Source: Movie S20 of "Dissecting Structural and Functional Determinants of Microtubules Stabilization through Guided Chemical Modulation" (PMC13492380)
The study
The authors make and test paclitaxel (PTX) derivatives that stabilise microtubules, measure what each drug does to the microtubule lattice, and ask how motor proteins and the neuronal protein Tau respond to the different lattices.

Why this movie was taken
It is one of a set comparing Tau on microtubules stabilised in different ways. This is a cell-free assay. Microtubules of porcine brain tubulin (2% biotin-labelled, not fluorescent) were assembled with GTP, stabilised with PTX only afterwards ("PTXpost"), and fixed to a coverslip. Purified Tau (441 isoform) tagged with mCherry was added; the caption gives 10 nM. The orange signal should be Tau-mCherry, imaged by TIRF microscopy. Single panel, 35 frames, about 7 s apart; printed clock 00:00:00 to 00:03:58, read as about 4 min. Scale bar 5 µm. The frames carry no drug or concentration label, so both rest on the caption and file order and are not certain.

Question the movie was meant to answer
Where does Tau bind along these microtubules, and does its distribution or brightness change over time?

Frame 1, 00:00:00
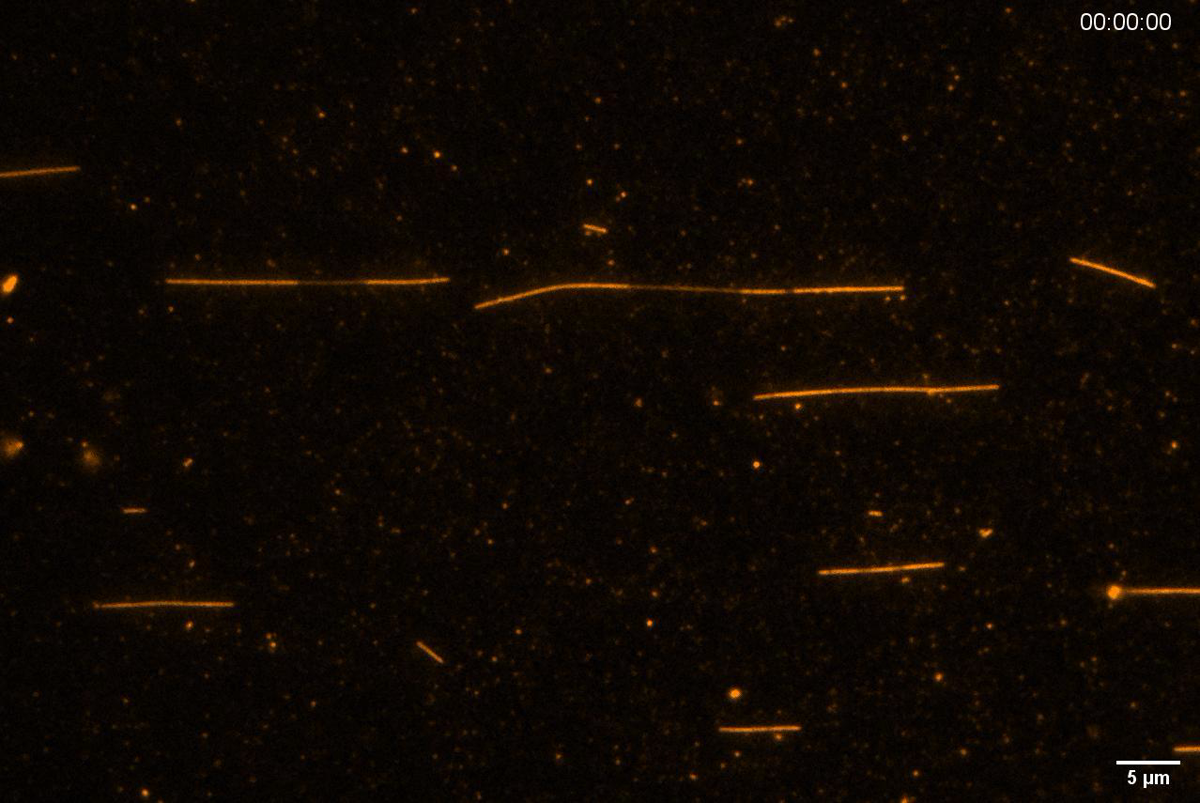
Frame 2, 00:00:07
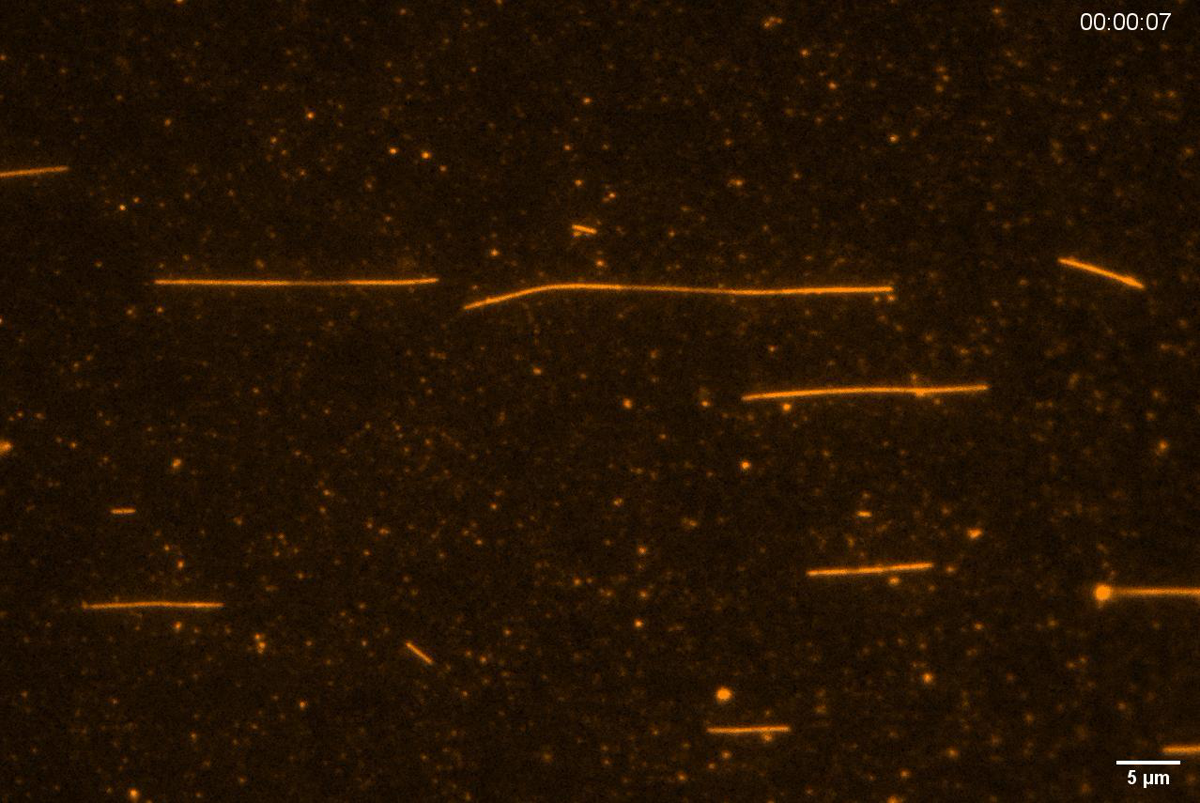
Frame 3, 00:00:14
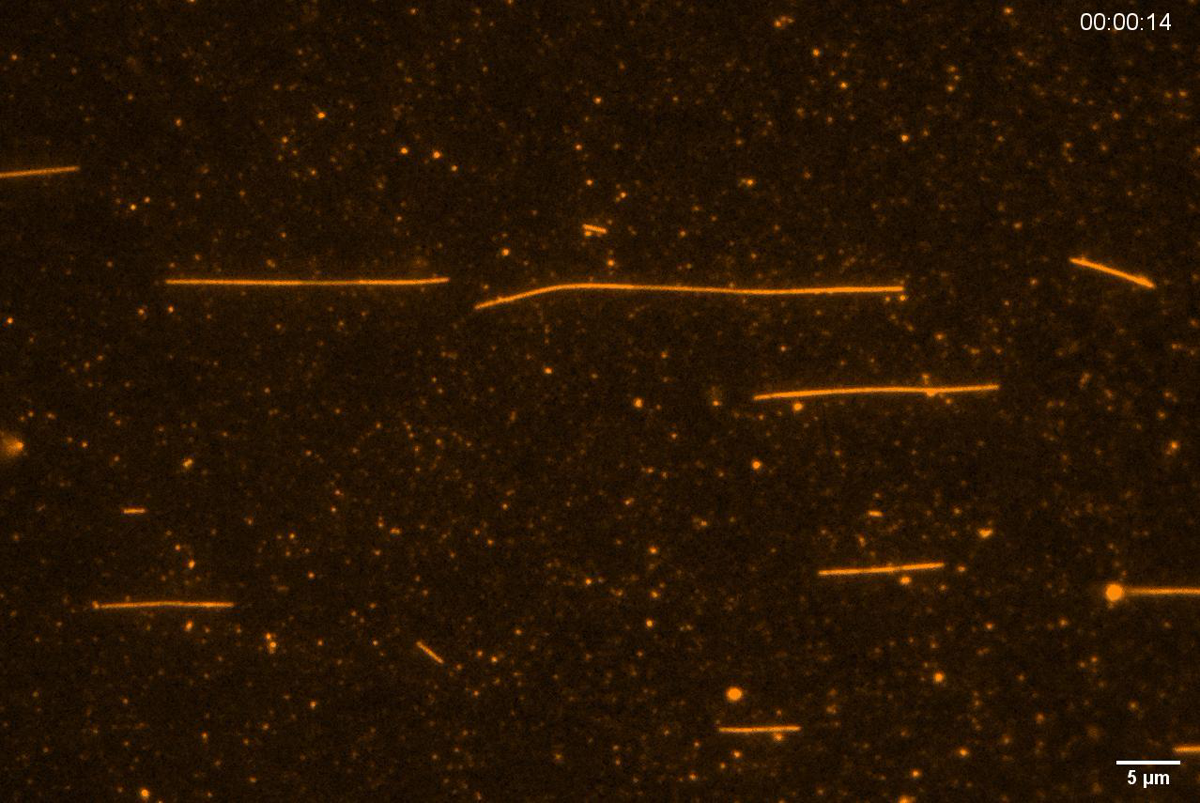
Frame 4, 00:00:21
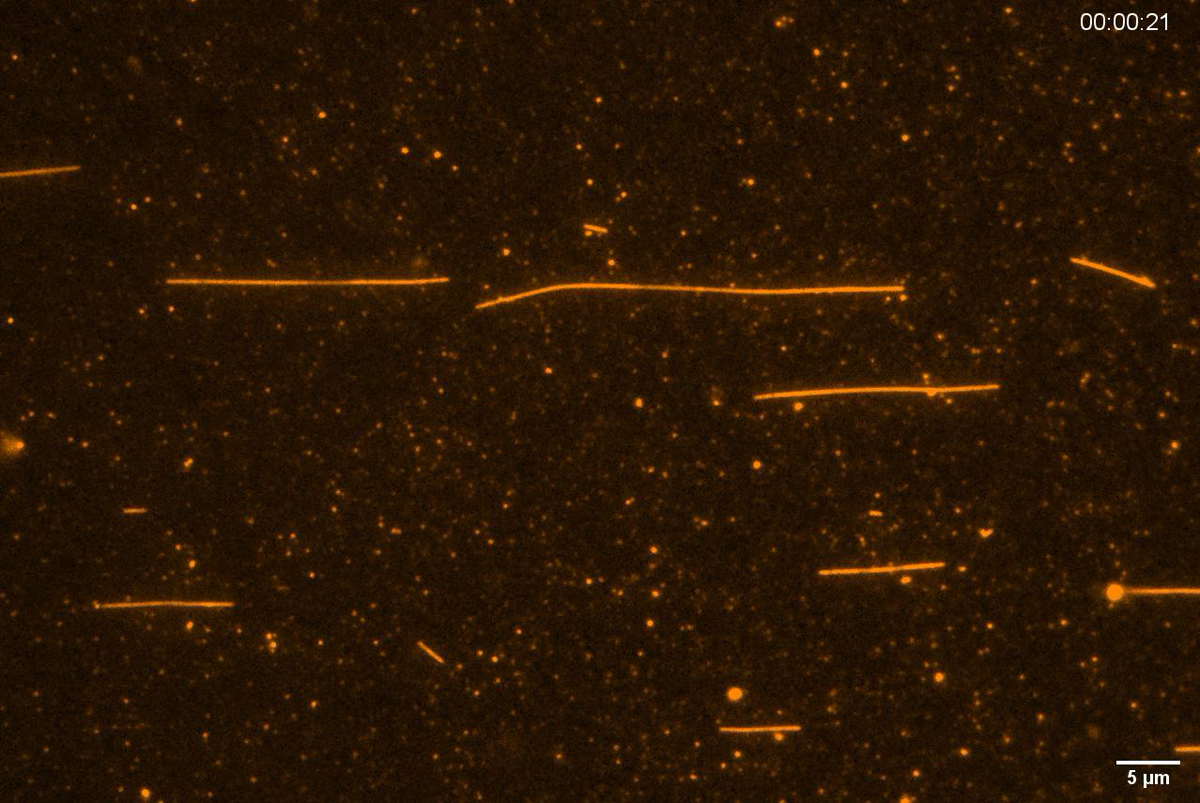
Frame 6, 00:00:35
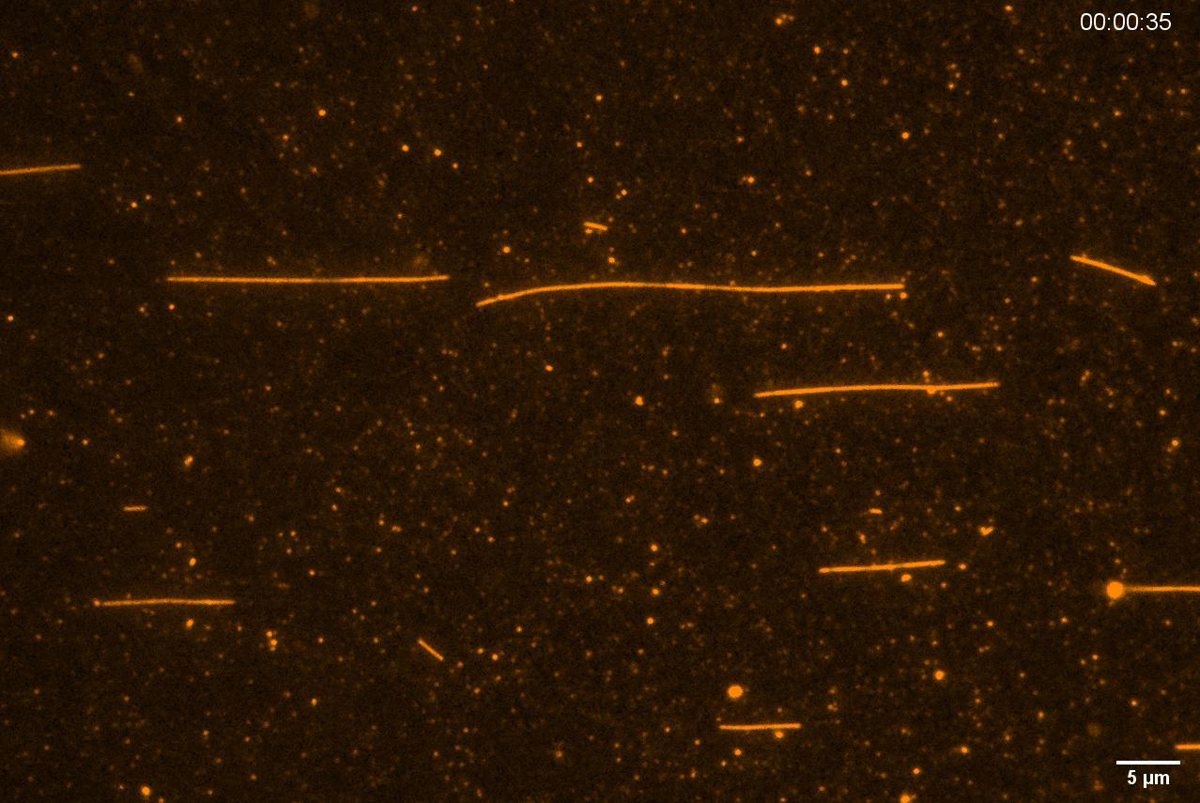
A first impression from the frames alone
Tau shows two coexisting densities, and sharp boundaries travel until the dense state covers the lattice. Seen: sparse interiors load within about 14 s. On the 22 µm filament they then stay near 60% of the dense level while sharp edges move inward. The gaps close at about 00:56, 01:10 and 01:45 and none reopens. Known from other work: Tau envelopes grow at their boundaries. Inference: if the caption is right, a lattice given paclitaxel only after assembly permits cooperative spreading to full coverage. A fixed lattice difference would not make a step travel, and simple saturation would not leave steps.

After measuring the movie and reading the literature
Tau coat spreads; movie caption likely wrong
Dense Tau patches on microtubules spread from their edges until they merge, as the paper and others report, but this file is a second-stage recording that is probably from a different drug (compound 1b), so it is not evidence about paclitaxel added after assembly.

What cannot be tested comes first. Nothing in the frames names drug or dose, no tubulin or IRM channel is shown, and the paper's Tau figure could not be opened. Bundling, lattice compaction and drug identity are therefore not measured here.

Tau binds microtubules either sparsely or as a dense cooperative layer, the envelope. The first reader saw both, with moving edges, and that is right for 3 of 3 gaps on 2 of 2 filaments. On the 22 µm filament the gap loads within about 14 s, holds near 60% of the dense level, and narrows from 5.45 to 0.90 µm in 63 s, with edges at 29 and 45 nm/s. Coverage reaches 1.00 by frame 11 there and by frame 16 on the 34 µm filament. Interiors do not reopen. Two things go against a simple story: one shorter filament develops a break near its end, and coated lengths shrink slightly at the ends.

The paclitaxel inference is not supported. Another file, si_022, shows the same field before Tau arrives; its final profile matches frame 1 here on 2 of 2 filaments (r = 0.94) and coverage runs on across the join. This is therefore the second half of the two-step protocol, 10 then 40 nM in the same area. The file list is scrambled: two files listed as Tau are cells and one listed as kinesin looks like Tau loading. Text-sorted order fits assay type and stage in 6 of 6 other files seen and makes this Movie S27, 40 nM Tau on compound 1b. That drug assignment is inferred, at 85-90%.

With it, the movie agrees with the paper: no full coverage on paclitaxel microtubules, full coating on 1b at 40 nM. Added Tau raised the sparse level relative to dense but sped up only 1 of 2 tracked edges. Closure is not universal: in si_021 three narrow gaps on two of four traced filaments persist throughout, perhaps because they are breaks. In si_016, probably the true PTXpost 10 nM movie, two tracked edges move at about 30 nm/s and much of the lattice is still sparse at four minutes.

The nearest outside paper opened, PMC13128492, already states that envelopes grow and shrink only at boundaries and can cover whole microtubules. Nothing biological is left as new. What remains is practical: the caption attached to this file is very probably wrong, and the paper's 12 s 'velocity' is a coverage rate, about tenfold or more above the few edge speeds tracked here.

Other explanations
1. PTXpost at 10 nM as captioned (about 3%). For: listed order. Against: Tau in frame 1, an earlier loading movie of the same field, full coverage against the paper's PTX statement, listed order wrong in 6 of 6 other files by type or stage.
2. Second stage on another drug, e.g. PTXpost 40 nM (about 10%). For: no burned-in label; drug not checked independently. Against: paper gives up to 60% coverage for PTXpost at 40 nM.
3. Uniform saturation (about 2%). For: sparse level does rise uniformly in the first 14 s and late narrow gaps are ambiguous. Against: plateau with moving edges, frames 3-8.
4. Fixed lattice difference as sole cause (about 2%). For: the split of the 34 µm gap and unequal edge speeds suggest local variation. Against: edges move through it.
5. Bundling or zippering (about 3%). For: not excluded without tubulin/IRM. Against: many separate nuclei merging at one common level in si_022.
6. Drift, focus or display scaling (under 2%). Frame 2 is shifted 12 px and frame 1 is dark, but within-frame ratios and edge positions survive.

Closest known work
Nearest outside paper: PMC13128492 (opened). Same: envelopes grow and shrink only at boundaries; at high Tau they cover whole taxol microtubules; in cells gaps close and patches regrow to full coverage at constant density. Differs: phosphorylation focus, other lattice. Nothing about the process is left as new.
PMC13492380 (source, opened): same two states, expansion and full coating at 40 nM. Differs: gives 12 s coverage rate, not edge speed.
PMC13619133 (opened): sharp envelope boundaries beside diffuse gaps, none on GMPCPP; static coverage in the passages read.
PMC13714281 (opened): envelopes on taxol microtubules, dwell times and Hill fits; no closing gaps in the passages read.
The 2019 and 2022 founding papers were searched, not found and not opened.

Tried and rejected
A check: wrong vertical band, measured background; redone in a check. A check: boxes for the shorter filaments missed them; redone in checks. A check: the straight-chord trace of the 34 µm filament misses its bend and gives false gaps of 121-219 px to the end; discarded for the curved trace. Some straight traces in si_016 in a check also missed their filaments (negative levels), so no coverage is quoted for si_016. Absolute brightness across the join was rejected: dense level falls from about 150 to 100 and background from 47 to 11.
Counter-example sought: in si_021 (by sorted order 1a, 40 nM), 4 filaments traced. Filament c has a gap of 9-13 px that persists for all 35 frames; filament a has two gaps of about 47 and 33 px that also persist, at 0.16-0.26 of dense. Whether these are bare lattice, breaks or two abutting filaments cannot be told without IRM. So closure is not universal across movies. My first report also called si_002 the supplementary text; that is si_001.

